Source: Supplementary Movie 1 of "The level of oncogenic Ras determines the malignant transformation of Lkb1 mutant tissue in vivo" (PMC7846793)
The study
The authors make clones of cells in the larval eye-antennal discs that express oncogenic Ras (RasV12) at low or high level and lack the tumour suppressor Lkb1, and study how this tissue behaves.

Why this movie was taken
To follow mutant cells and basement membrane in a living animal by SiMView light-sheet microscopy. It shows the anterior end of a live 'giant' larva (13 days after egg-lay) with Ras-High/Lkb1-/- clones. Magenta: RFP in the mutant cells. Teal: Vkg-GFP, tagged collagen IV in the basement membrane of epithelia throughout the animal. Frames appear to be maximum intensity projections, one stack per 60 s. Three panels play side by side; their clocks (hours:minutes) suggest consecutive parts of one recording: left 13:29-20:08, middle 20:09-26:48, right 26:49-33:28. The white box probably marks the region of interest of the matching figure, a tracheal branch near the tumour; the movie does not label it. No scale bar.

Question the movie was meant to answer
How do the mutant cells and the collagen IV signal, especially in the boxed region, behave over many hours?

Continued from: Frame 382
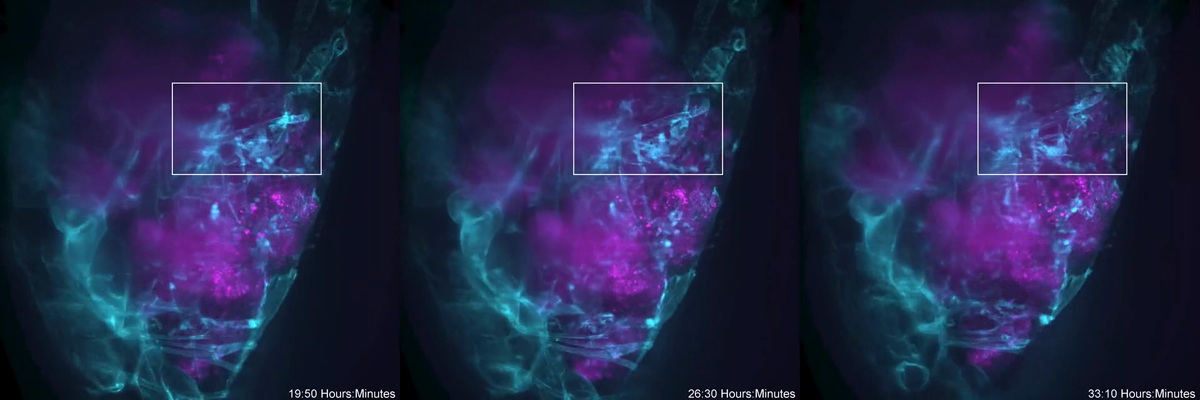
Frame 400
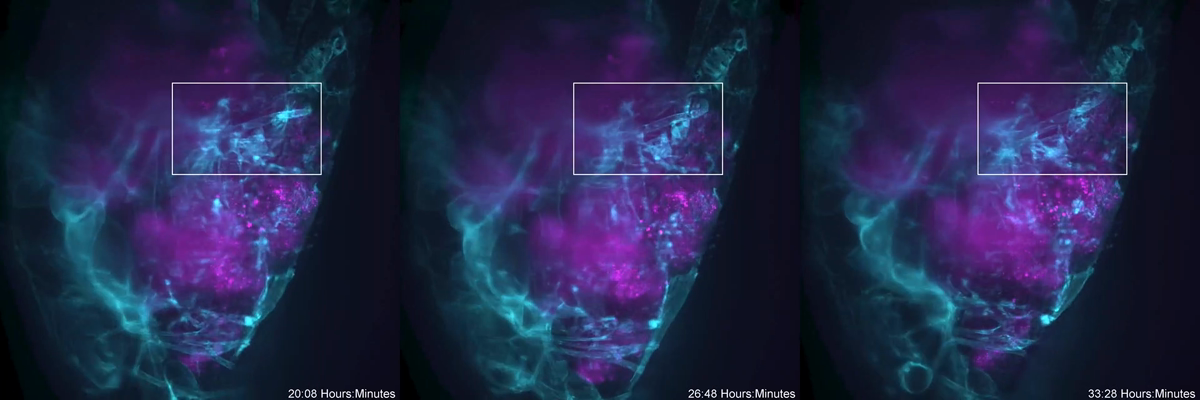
The larva keeps moving its head to the end of the recording, and its mutant tissue and much of its collagen still shift together and recover. In the third panel the low RFP cluster brightens at 33:22 as the Vkg-GFP-lined wall loops and the boxed mesh thins. By 33:28 the wall is smooth, the mesh has refilled and the cluster is dimmer, again fitting muscle pull on a tethered, elastic matrix. The second panel retracts at 26:36 and re-extends by 26:39.

The branch and its trunk keep their lasting changes. In the first panel the slack trunk draws into close, concertina-like folds by 20:05, resembling the start of the next panel, as expected if it shortened after losing the branch's pull. The branch ends as a bright frayed stub at 20:08, a dim tube with a hanging clump at 26:48, and little more than the clump at 33:28. Collagen IV has therefore been displaced and probably partly lost there.

Flank RFP puncta are modestly sparser at 20:08 than at 26:48, and at 33:28 they are spread more widely, with more Vkg-GFP clumps among them. Mutant cells or fragments may be accumulating there, but rotation could expose both. Whether mutant cells caused the branch's failure or entered it cannot be told from projections.

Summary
RasV12-high, Lkb1-deficient cells form large masses in the head of a living larva, among collagen IV sheets and tubes that tether organs while letting them move. RasV12 is known to drive growth and survival, while Lkb1 loss disturbs polarity and energy control; abnormal discs are known to delay pupariation through Dilp8 (PMC4640092), which probably prolongs this growth.

From 13:29 to 33:28 the larva repeatedly extends and retracts its head, probably by muscle and hemolymph pressure, and tumour and matrix move together within minutes. Until 18:20 the boxed branch alternates between a straight tube (14:21, 18:10) and an open mesh (14:32, 16:12), and the collagen-lined wall folds and smooths to the end (27:52-28:42, 31:38-32:20). There collagen IV behaves as an elastic, anchored network.

One change is not reversible. Between 18:20 and 18:21, during a strong head retraction, the branch's bright sheath shortens to a frayed stub and its smooth link to the trunk collapses. It is not restored in the remaining 15 hours. The trunk draws into close folds by 20:05, and from about 24:10 the frayed fibres gather into a clump beside an increasingly dim tube. The main mutant masses do not visibly spread.

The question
The movie answers partly. Collagen IV at the boxed branch fails abruptly and then declines. Comparing similar postures, Vkg-GFP brightness in the outer half of the box is steady until about 18:20, then falls by about a fifth by the end, while the wall on the other side does not dim, so bleaching is an unlikely cause. Displacement of the sheath and true loss both probably contribute.

Mutant cells become somewhat more prominent beside it. RFP brightness in the same area rises by about a fifth over the recording. At the flank it climbs mainly during the first panel, with a step at 18:21, then levels off; it does not jump where one panel follows another. This would fit mutant tissue moving in or being exposed as the matrix opens. The movie does not show whether mutant cells weakened the branch, and invasion across basement membrane cannot be judged in projection.

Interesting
1. The branch gives way within one minute, at the strongest head retraction in more than an hour. Matrix weakened by tumour proteases or stretched by tumour growth could fail under ordinary muscle pull, and the trunk's later folding would then be lost tension. I am confident of the lasting change and its timing, moderately sure of mechanical failure, and unsure of prior weakening. A tracheal-cell marker in three dimensions, protease inhibition, laser cutting of intact branches and control larvae would test this.

2. RFP puncta lie among small Vkg-GFP clumps at the flank (33:28). These could be mutant cells with matrix fragments, or hemocytes that engulfed both. My confidence in either is low. A hemocyte marker, a death reporter and tracking in single z-planes would separate them.

3. The wall beside the tumour returns to the same fold (28:00-28:42) and, unlike the branch, keeps its form. A soft or locally anchored site could absorb the strain there. I am confident that the fold recurs, but the protective role is a guess. Paralysing the larva, mapping strain and comparing collagen intensity at wall and branch over hours would test it.

